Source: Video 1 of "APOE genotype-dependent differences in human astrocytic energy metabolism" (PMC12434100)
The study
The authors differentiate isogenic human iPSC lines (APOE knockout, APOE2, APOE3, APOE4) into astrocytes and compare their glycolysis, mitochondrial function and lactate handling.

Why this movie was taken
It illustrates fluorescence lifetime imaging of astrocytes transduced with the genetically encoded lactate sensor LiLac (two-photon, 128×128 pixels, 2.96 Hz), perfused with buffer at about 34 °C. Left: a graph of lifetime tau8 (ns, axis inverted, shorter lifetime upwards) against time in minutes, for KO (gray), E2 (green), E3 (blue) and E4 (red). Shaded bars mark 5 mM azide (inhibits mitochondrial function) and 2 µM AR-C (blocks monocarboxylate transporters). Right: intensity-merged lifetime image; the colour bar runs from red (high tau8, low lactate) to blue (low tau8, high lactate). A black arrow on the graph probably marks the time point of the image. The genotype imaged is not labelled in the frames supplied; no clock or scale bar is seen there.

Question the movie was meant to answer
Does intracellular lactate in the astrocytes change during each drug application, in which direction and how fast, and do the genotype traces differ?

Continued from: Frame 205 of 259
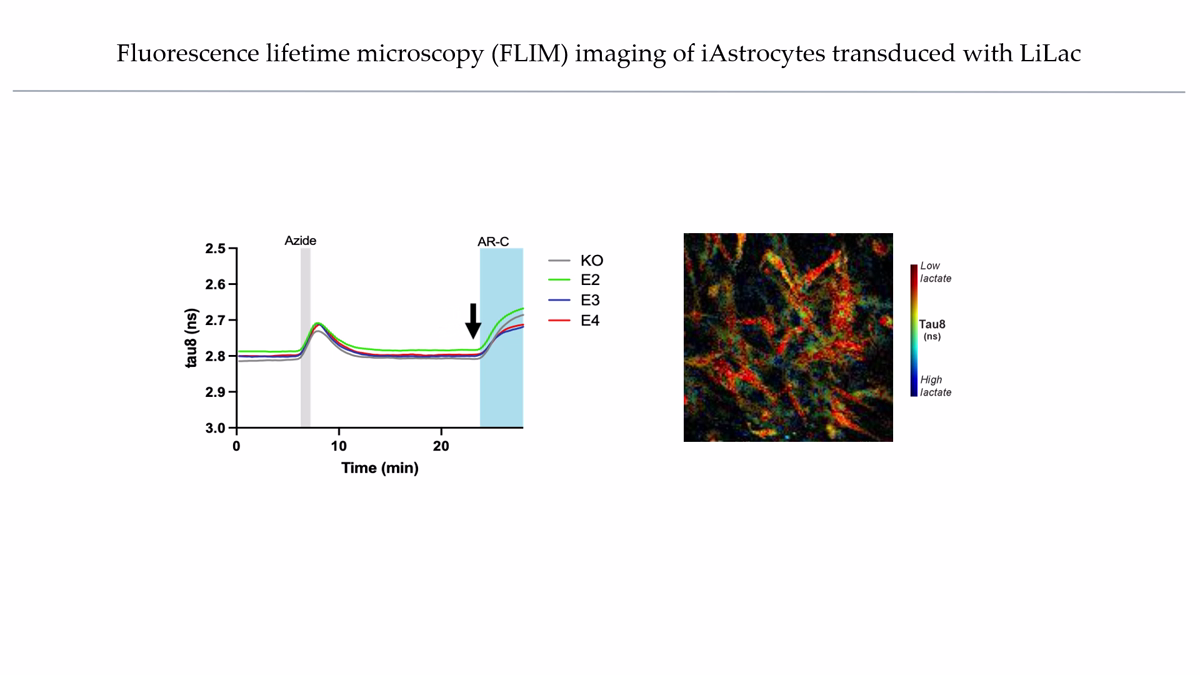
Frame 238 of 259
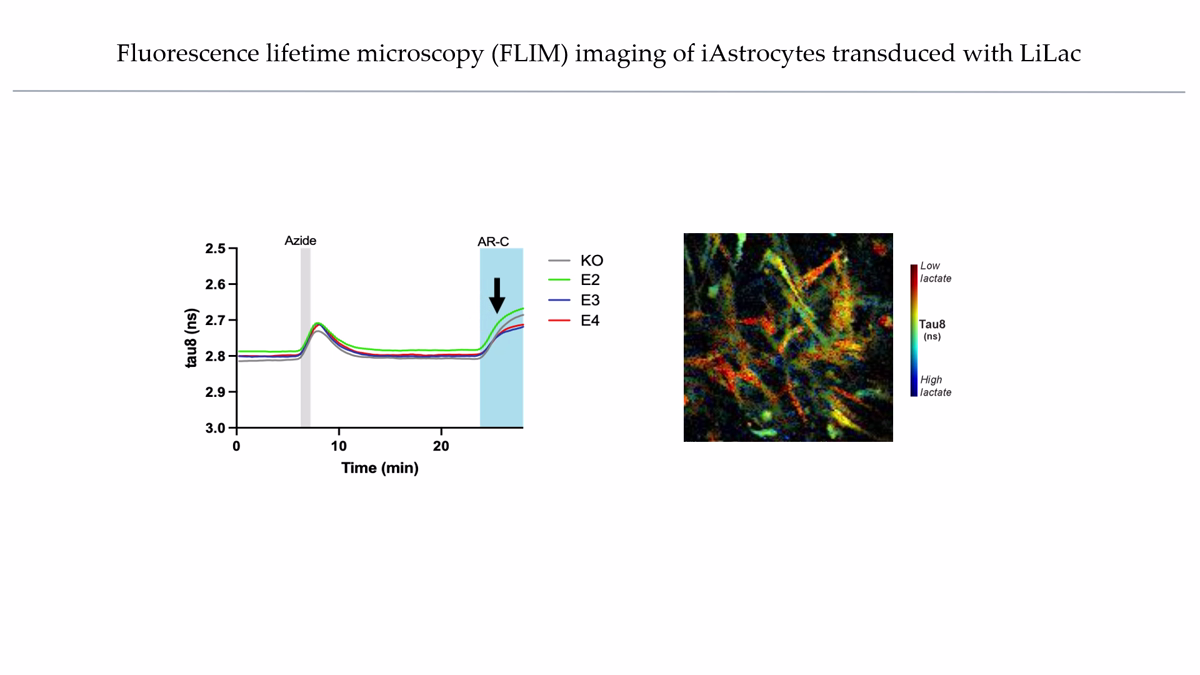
The astrocytes are now trapping lactate that they had been exporting. With AR-C closing their transporters, lactate dehydrogenase keeps making lactate that cannot leave, which shows that the quiet baseline hid net export. LiLac begins to shorten in lifetime about as the arrow reaches the AR-C bar, and the shift is still growing at about 25.4 minutes. With the HEK-cell calibration the early slope is very roughly 0.1–0.2 mM per minute, close to the 2 µM per second measured in primary astrocytes by the same kind of block (PMC3582500).

The response no longer follows the azide pattern. The long central process and the vertical process move strongly, and small cells at the upper and lower edges move most, although the lower ones hardly answered azide. They probably lean on glycolysis and export even at rest, and their response shows that they carry working LiLac. The lower bands, the shorter arm of the V and a cell at the side edge did answer azide, yet move little now. Such cells may oxidise most of their pyruvate at rest, or export through MCT4, which AR-C155858, if that is the compound used, does not block (PMC4357239).

All genotypes rise. Their slopes are alike for the first half-minute or so, then KO, from the lowest baseline, draws level with E3 and E4. Without error bars that difference remains tentative.

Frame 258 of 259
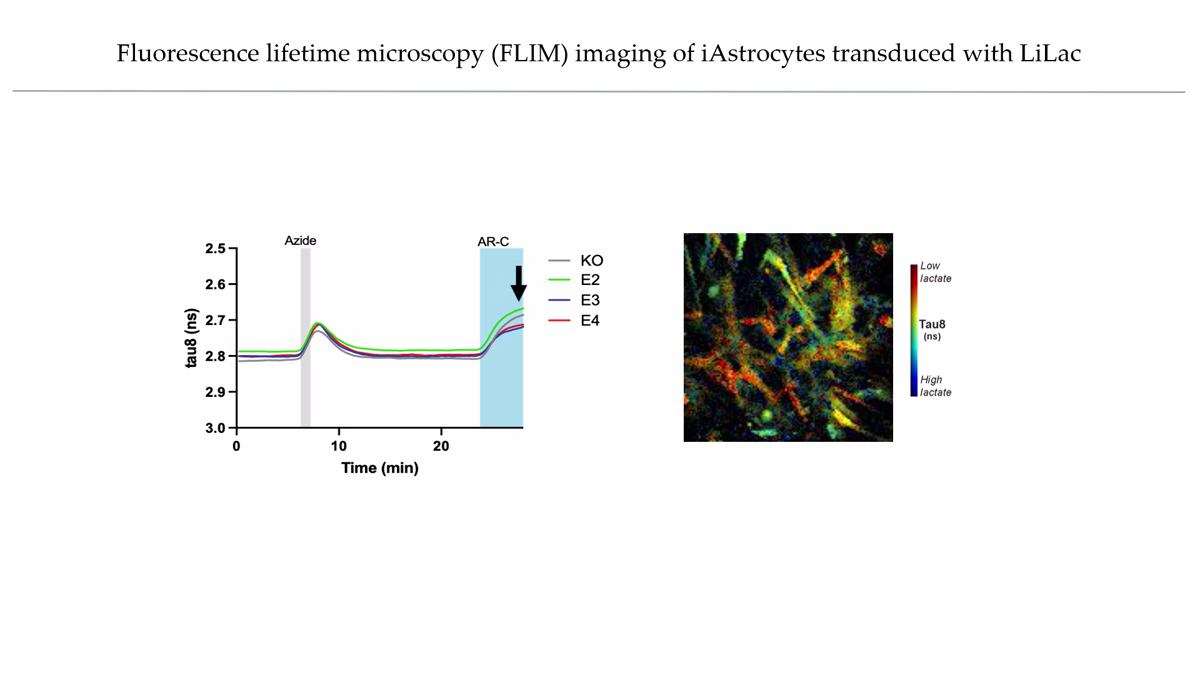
The astrocytes keep trapping lactate under AR-C, but the rise slows as the arrow reaches about 27.5 minutes. Lactate may be restraining its own production through mass action at lactate dehydrogenase or acidification, while mitochondrial use or remaining export catches up. LiLac saturation does not explain it: lifetimes of 2.67–2.72 ns are far from the roughly 1.8 ns of saturated sensor in HEK cells (PMC9133083), and would correspond very roughly to only 0.8–1 mM. E3 and E4 also flatten first, near 2.72 ns, while E2 and KO continue to about 2.67 and 2.69.

From baseline, E2 and KO shift by roughly 0.11–0.12 ns, against 0.08 for E3 and E4. Azide shifted all four similarly, so this divergence may reflect export or disposal of lactate more than maximal glycolysis. The traces part within about a minute and a half of block and keep separating, so different production at rest and different later disposal could both contribute. No error bars are shown.

The imaged cells hold their uneven pattern with little further shift. The long central process is mid-scale and the vertical process moves a little further, while the shorter arm of the V and the lower bands stay nearer low lactate, suggesting separate cells with lasting differences in how they handle lactate. Without washout, reversibility remains untested.

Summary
Astrocytes turn glucose into pyruvate, then oxidise it in mitochondria or reduce it to lactate, which monocarboxylate transporters can export. LiLac's lifetime reports the resulting cytosolic balance. For about six minutes, all four genotype traces stayed nearly flat near 2.79–2.81 ns, and most imaged processes kept a long, low-lactate lifetime. Azide, applied at about 6.3–7.2 minutes, raised lactate within tens of seconds, probably because blocked respiration sped glycolysis and left more pyruvate and NADH for lactate dehydrogenase. Lifetime shortened by about 0.08–0.09 ns, peaking near 8 minutes. The cells cleared this lactate by about 12–13 minutes, so the response was reversible, and then held steady for about eleven more minutes. AR-C, from about 24 minutes, trapped lactate that the cells had been exporting. The rise began within about half a minute and slowed without a full plateau. By the end, E2 and KO had shifted by 0.11–0.12 ns, E3 and E4 by about 0.08. With a published HEK-cell calibration (PMC9133083), lactate went very roughly from 0.5 mM at rest to 0.8–0.9 under azide and 0.8–1 under AR-C, far from saturating the sensor.

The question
The movie answers direction and timing clearly, but genotype only partly. Lactate rises during both treatments. Azide's effect starts within tens of seconds, peaks just after the bar and reverses over about five minutes (frames 46, 76, 108 and 141). AR-C's effect starts within about half a minute and is still growing slowly at the end (frames 205, 238 and 258). The images follow a steady pace that the arrow does not, so the arrow lags the cells around the azide response by up to about two minutes, and absolute times are best read from the traces. The genotype traces respond similarly to azide but separate under AR-C, with E2 and KO above E3 and E4. No error bars, replicate numbers or lactate calibration are shown, and the imaged genotype is unlabelled. The lifetime images therefore support the response itself, not a genotype difference.

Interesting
Neighbouring cells answer the two drugs differently. Small cells at the upper and lower edges shift most under AR-C; the lower ones hardly answered azide. The lower bands, the shorter arm of the V and a side-edge cell did answer azide but moved little with AR-C. In single astrocytes and glioma cells the ratio of the block-induced rate to the azide-induced rate separates glycolytic from oxidative cells (PMC3582500), so the edge cells may be more glycolytic and the others more oxidative. MCT4, which AR-C155858 spares (PMC4357239), could also keep those others low. I am confident of the pattern, not the cause. Single-cell rates for both drugs, an added MCT4 inhibitor and later staining for MCT1, MCT4 and GFAP would test it.

The genotypes pair unexpectedly: E4 follows E3, while E2 follows KO. APOE2 might resemble APOE loss in lactate handling. I am unsure without statistics. Repeating clones, adding an MCT4 inhibitor and tracing labelled glucose would test it.

Lactate accumulation slows under AR-C, at different levels between genotypes. Product inhibition, acidification, oxidation or residual export could explain this; sensor saturation does not. The slowing is clear; its cause is a guess. Adding azide during AR-C, monitoring pH and calibrating LiLac in each line would help separate them.

